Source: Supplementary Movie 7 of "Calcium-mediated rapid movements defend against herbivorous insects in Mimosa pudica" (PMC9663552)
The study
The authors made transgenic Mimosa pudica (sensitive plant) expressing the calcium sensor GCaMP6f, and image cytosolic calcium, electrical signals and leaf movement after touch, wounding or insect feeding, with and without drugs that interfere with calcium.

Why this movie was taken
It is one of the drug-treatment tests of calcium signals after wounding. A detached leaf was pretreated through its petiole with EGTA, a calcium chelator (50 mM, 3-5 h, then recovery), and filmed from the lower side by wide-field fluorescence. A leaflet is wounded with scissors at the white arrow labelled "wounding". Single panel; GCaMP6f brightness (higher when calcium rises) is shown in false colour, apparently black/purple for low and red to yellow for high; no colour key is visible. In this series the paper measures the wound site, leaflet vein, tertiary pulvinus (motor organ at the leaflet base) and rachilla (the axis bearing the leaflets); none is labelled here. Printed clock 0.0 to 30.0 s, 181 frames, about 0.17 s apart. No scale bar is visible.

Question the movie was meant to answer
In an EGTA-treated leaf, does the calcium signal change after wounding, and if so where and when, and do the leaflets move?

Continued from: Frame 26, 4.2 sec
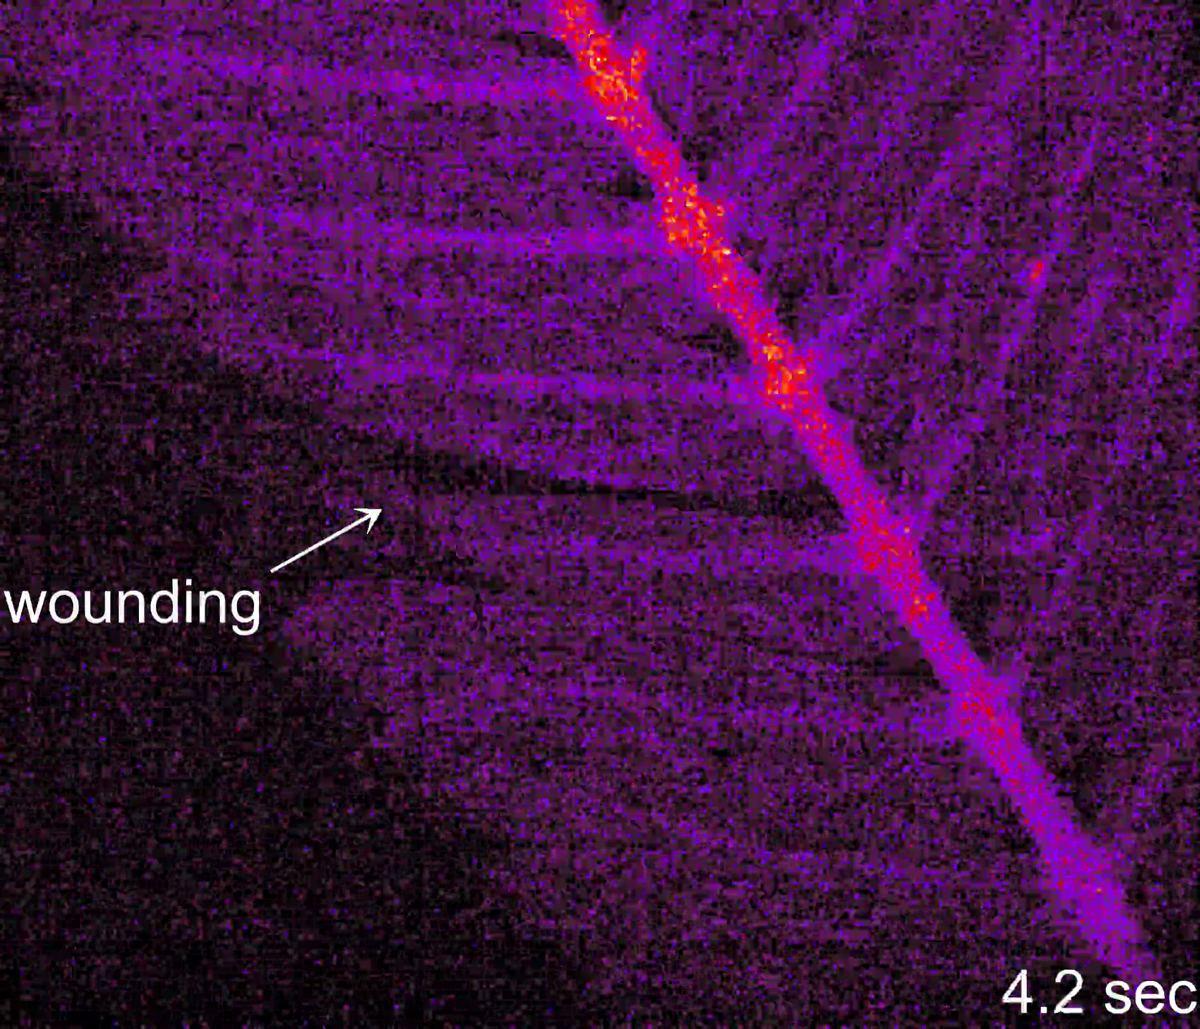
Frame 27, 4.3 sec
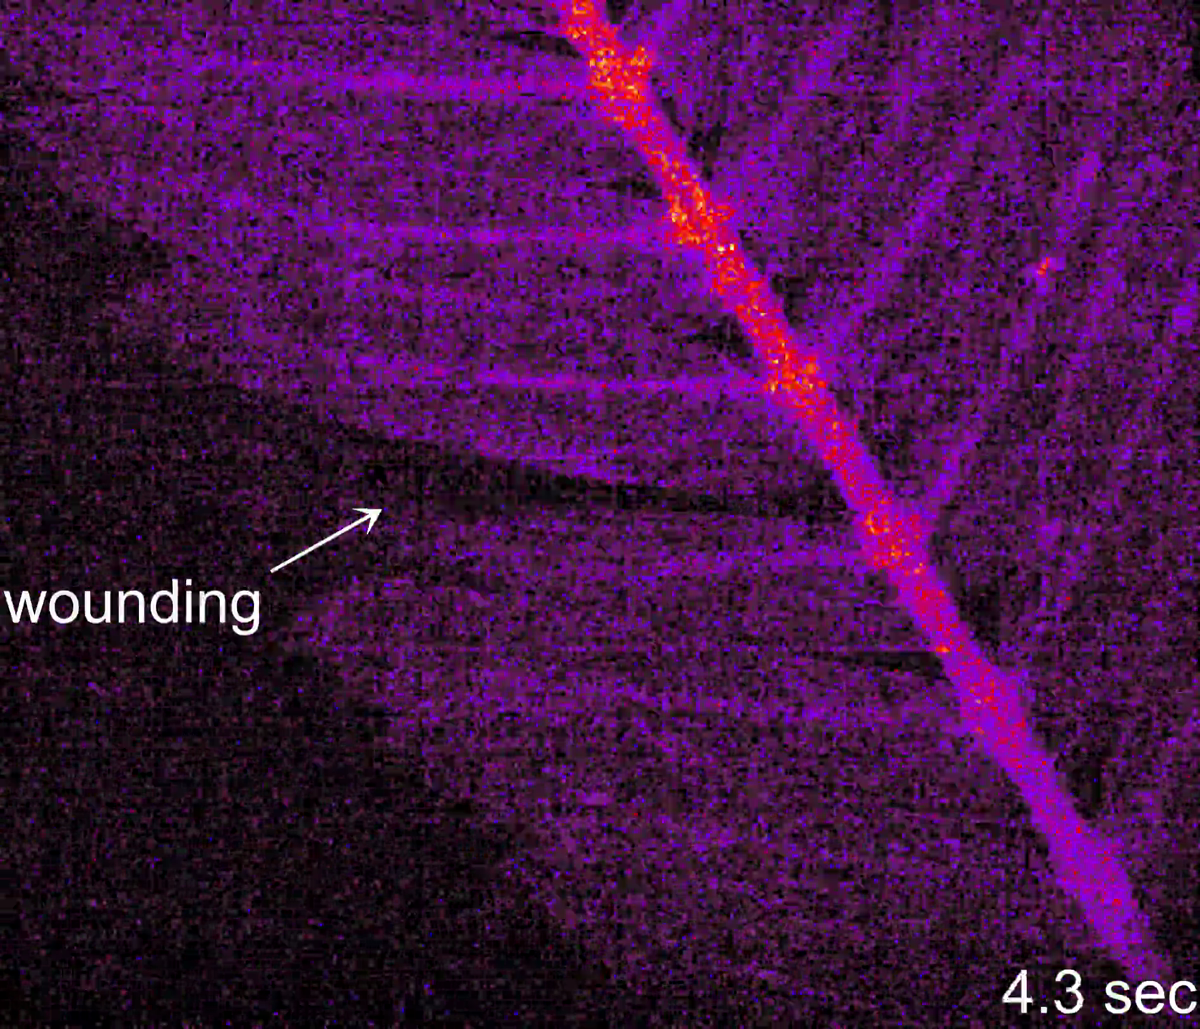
The leaf is still being moved by the scissors, and no calcium signal is spreading from the marked leaflet. The rachilla shifts further away from the marked side, carrying leaflets on both flanks, so the rebound seen in the last step continues. The gap between the marked leaflet and the neighbour nearer the arrow widens, mostly toward the tips, while both veins keep nearly the same angle to the rachilla. Blades pushed apart or released at their outer ends would do this. A pulvinus losing turgor would instead swing its leaflet from the base.

GCaMP6f looks slightly brighter and more speckled at the marked leaflet's insertion, but so do other insertions along the rachilla, and neighbouring veins sharpen too. A change in focus or motion blur explains that better than a wound signal, especially as the marked leaflet's own vein stays faint. The tissue by the arrow is darker, through shadow or displacement, and shows no clear cut edge, so EGTA's effect remains untested.

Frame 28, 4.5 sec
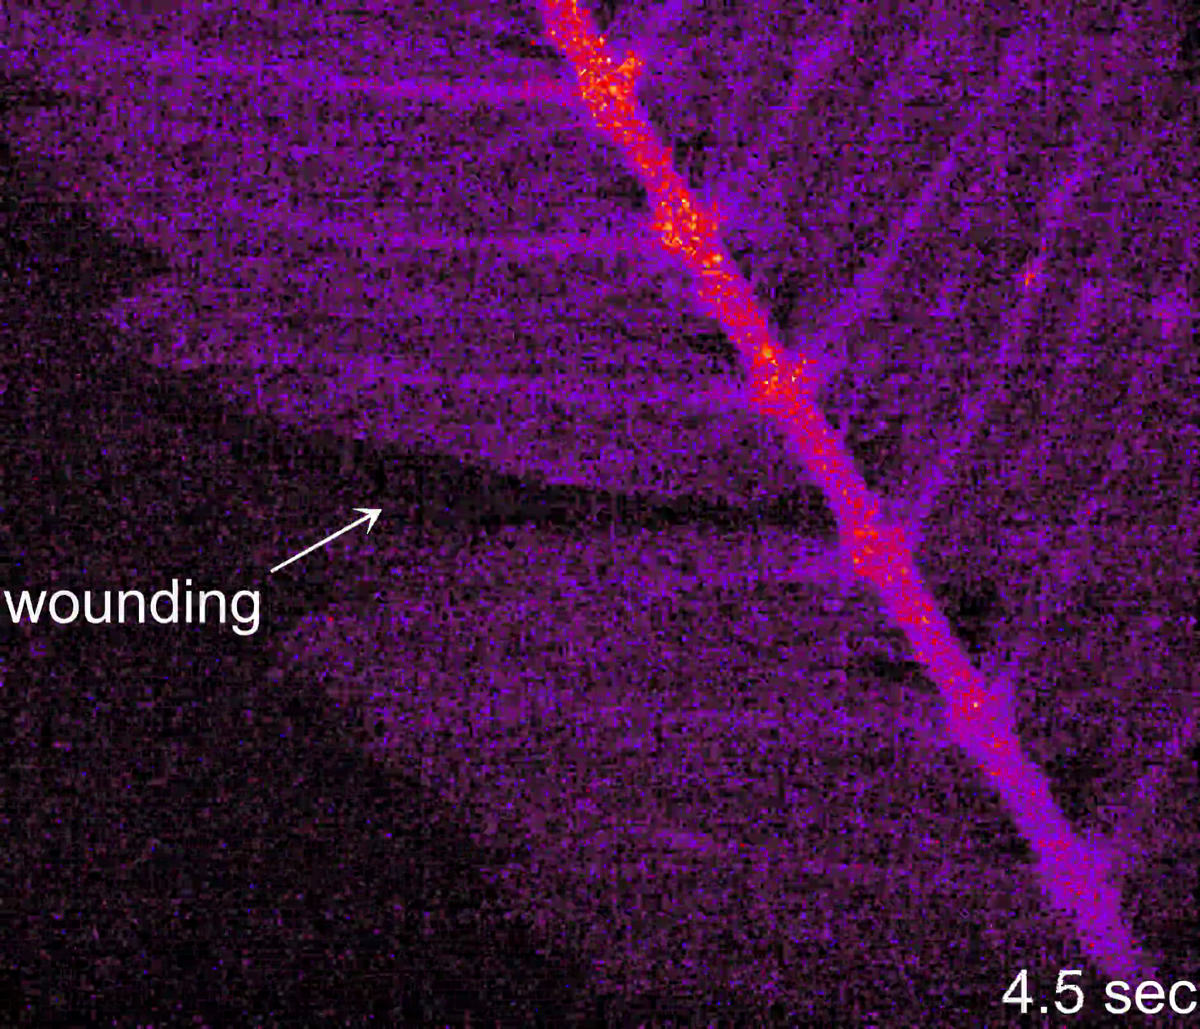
The leaf swings back toward the marked side, reversing the last two steps, and its cells still show no calcium response. The rachilla and leaflets on both flanks move together by nearly the same amount, which fits the scissors tugging or releasing the whole leaf.

The gap beside the marked leaflet widens again, now also close to the rachilla. Early folding by its pulvinus could do this, but no GCaMP6f rise comes first at that insertion, and this gap has already opened and closed too fast for motor cells to lose and regain turgor. Above the arrow, the neighbouring leaflet's outer end comes back into view, so the earlier dimming there was indeed shading or displacement; the scissors may be shifting or withdrawing.

GCaMP6f in the marked vein and the neighbour's is fainter, probably from motion blur. A cut cannot be confirmed, so the silence still says nothing about EGTA.

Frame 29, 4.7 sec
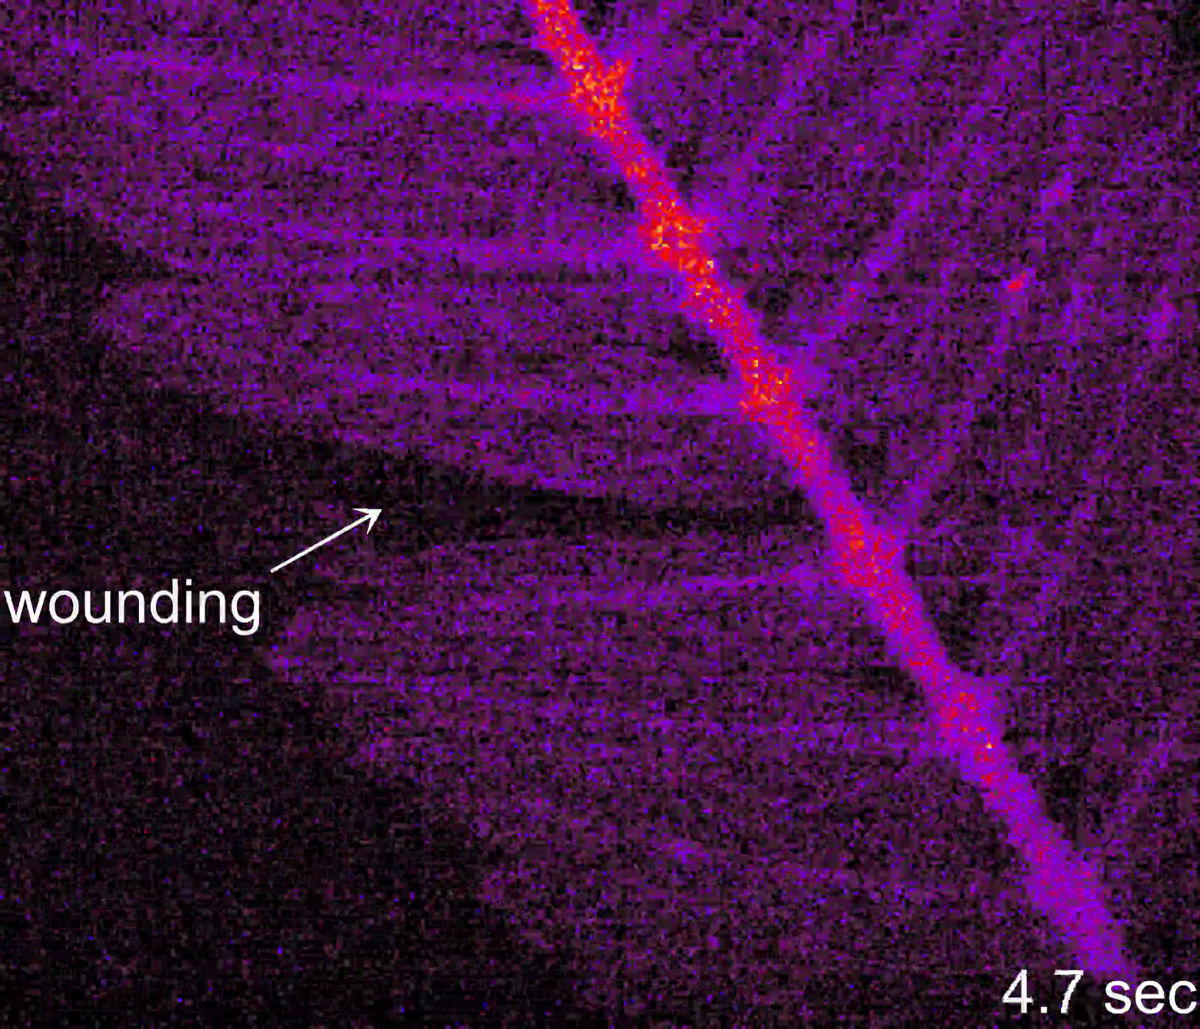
The leaf keeps moving toward the marked side, and its cells show no calcium signal that can be separated from this movement. The rachilla and leaflets on both flanks travel together by a similar amount, so the scissors are probably still pulling or releasing the whole leaf.

The inner part of the marked leaflet's vein reappears, running from its insertion into the blade and angled slightly away from the neighbour across the gap. A wound signal could brighten this vein first, but veins of uncut leaflets on both flanks sharpen in the same step, so better focus or less motion blur is likelier. GCaMP6f does not rise at the marked insertion or in the adjoining rachilla, where an arriving signal should appear next.

The gap stays open, and the other leaflets remain spread, giving no sign of turgor loss in their pulvini. The cut remains unconfirmed, so EGTA's effect is still untested.

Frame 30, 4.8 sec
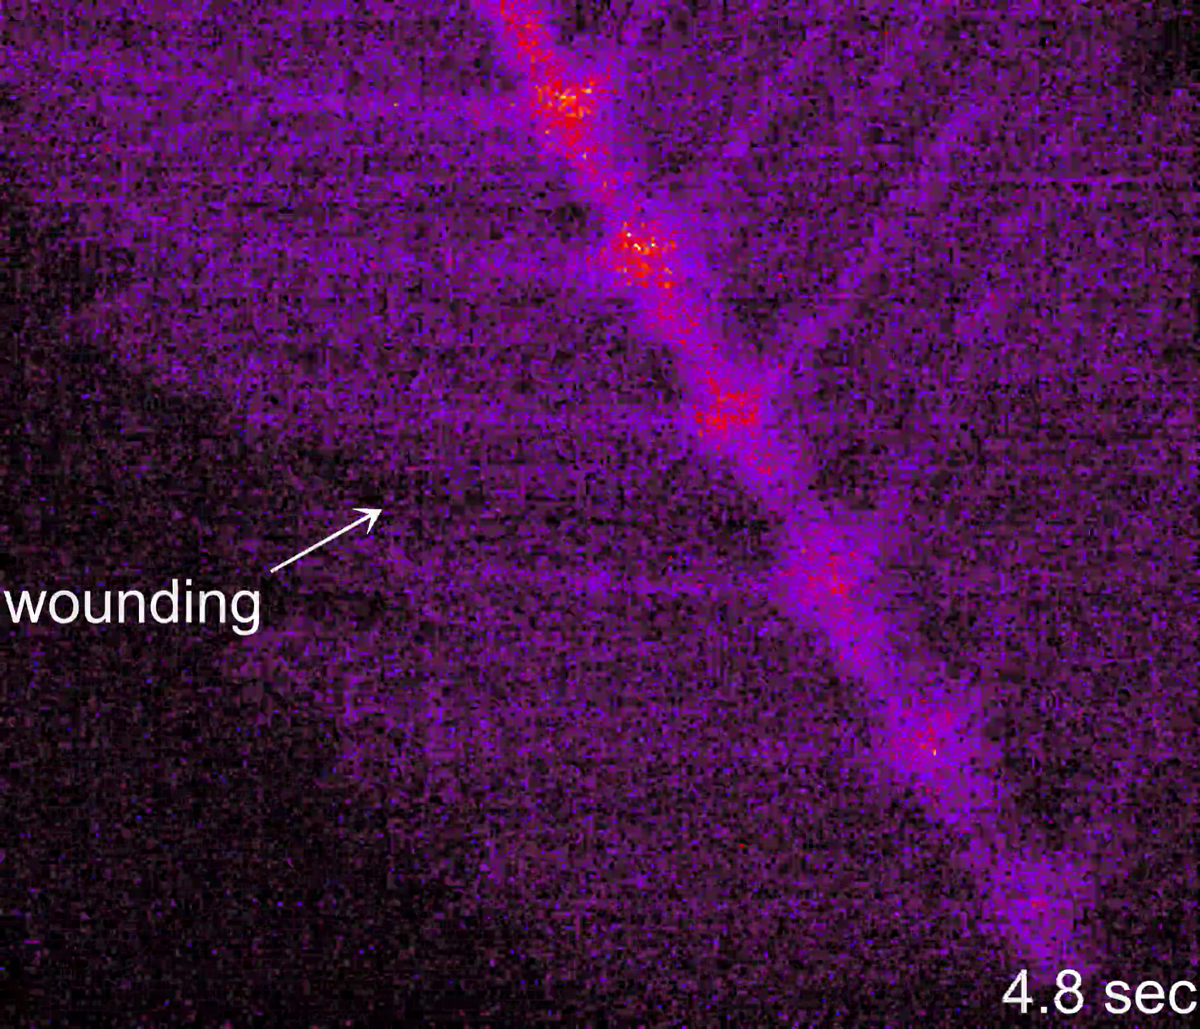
The leaf is jerked further toward the marked side, its cells showing no calcium rise. The rachilla and leaflet insertions on both flanks travel together by nearly the same amount, so this is probably another scissor tug, perhaps the cut itself, rather than bending by individual pulvini.

GCaMP6f along the rachilla becomes broader and dimmer, and leaflet veins on both sides almost dissolve into the blades. Calcium spreading out of the vascular tissue would widen the signal without weakening its centre, and would start near the marked leaflet. Here every insertion softens at once, so motion blur or a shift out of focus is the better explanation, and the dimming is not evidence of falling calcium.

The gap beside the marked leaflet is also nearly lost, but blur could hide it as easily as closure could. Leaflet angles are too smeared to judge small pulvinar movements. The cut remains unconfirmed, and so does any effect of EGTA.

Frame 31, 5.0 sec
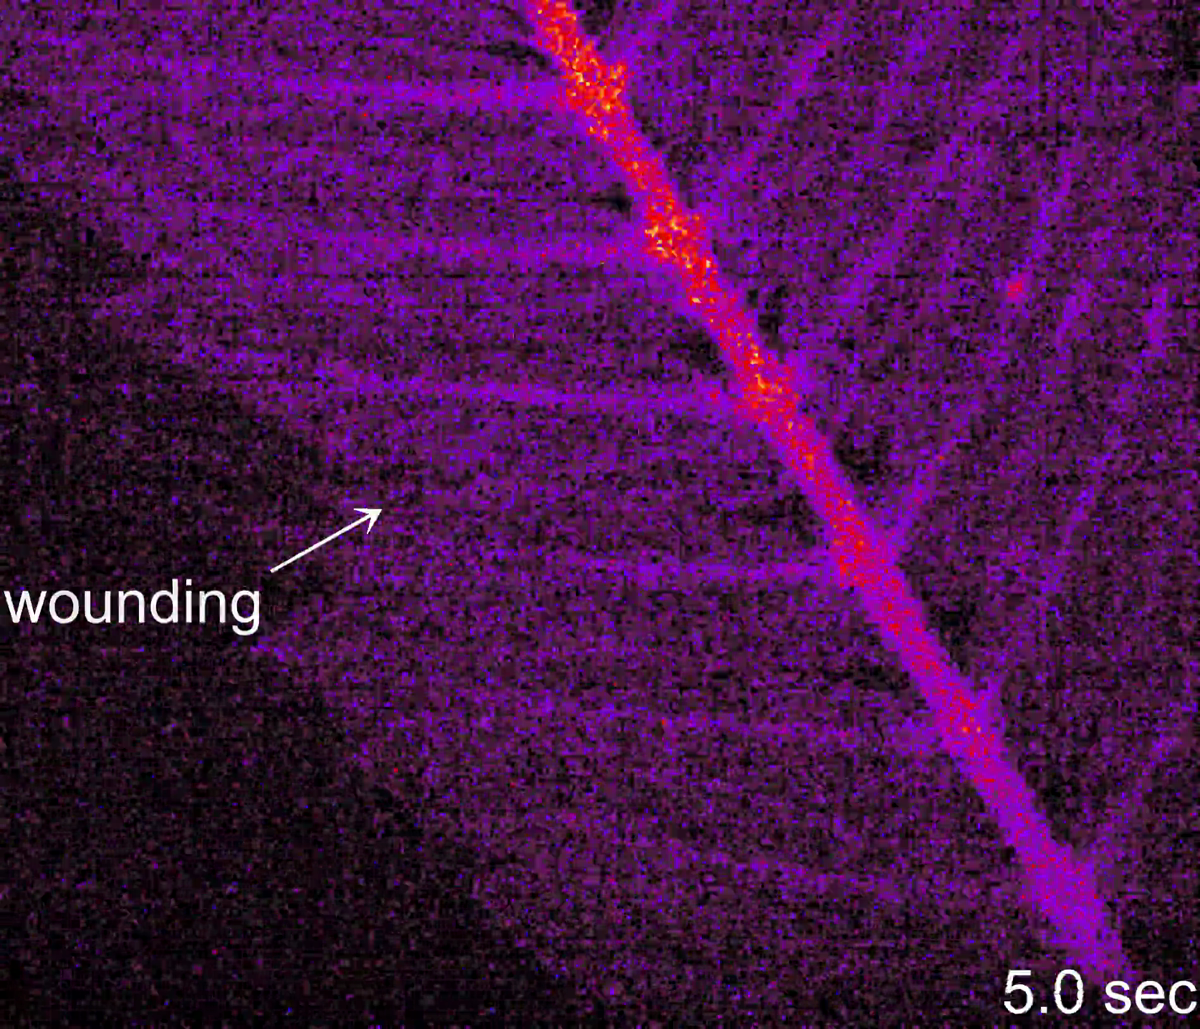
The leaf springs back away from the marked side, probably as the scissors release it. The rachilla and the leaflet insertions on both flanks shift together by similar amounts, so the motion is passive recoil rather than bending by individual pulvini.

GCaMP6f becomes narrower and brighter along the whole visible rachilla, and leaflet veins on both flanks reappear. A wound signal would be expected to start in the marked leaflet and reach distant insertions later. This simultaneous recovery, just after everything softened, instead supports the previous note's blur or focus explanation. The small bright spot in an opposite leaflet also returns; it was there at the start of the movie, so it is a fixed feature rather than a response.

The marked leaflet's inner vein is traceable again but fades short of the arrow, perhaps because the blade was cut or remains shaded. Neither it nor its insertion brightens selectively. The leaflets remain spread, with no sign of pulvinar turgor loss. Release suggests a cut may just have been made, but it is too soon to judge EGTA.

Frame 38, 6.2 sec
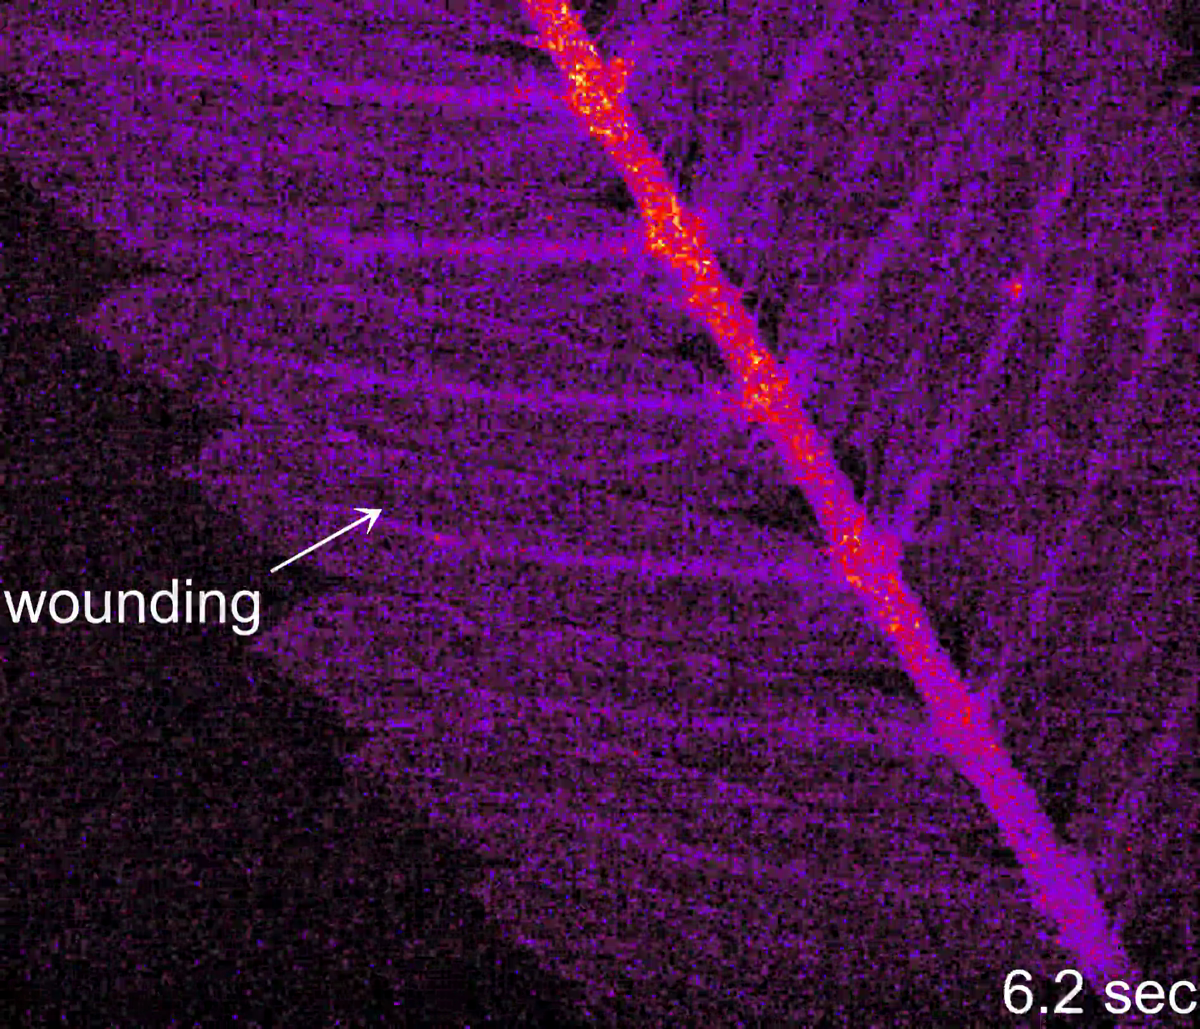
The leaf comes to rest after the scissor handling, and a cut now shows in the marked leaflet. A thin line starts at the blade margin above the arrow and slants toward the midvein. Nothing like it was there before the scissors came, so it is probably a fresh cut edge rather than a minor vein, made while the blade was shaded or displaced, between about 3 and 5 s. Blade tissue remains beyond it, so the leaflet is slit rather than severed.

The rachilla is back at its starting position and the dimmed outer ends on the marked side return over about a second, so the scissors have probably withdrawn. The outer part of the marked leaflet still sits slightly off its original line while its base does not, as expected of a blade that was pushed.

GCaMP6f is a little clearer than at the start where the marked vein passes the arrow, but not in the uncut neighbours' veins. An early wound response could do this, as could the blade's new tilt. No front advances toward the rachilla and no leaflet folds. Only about a second has passed since release, too little to judge EGTA.

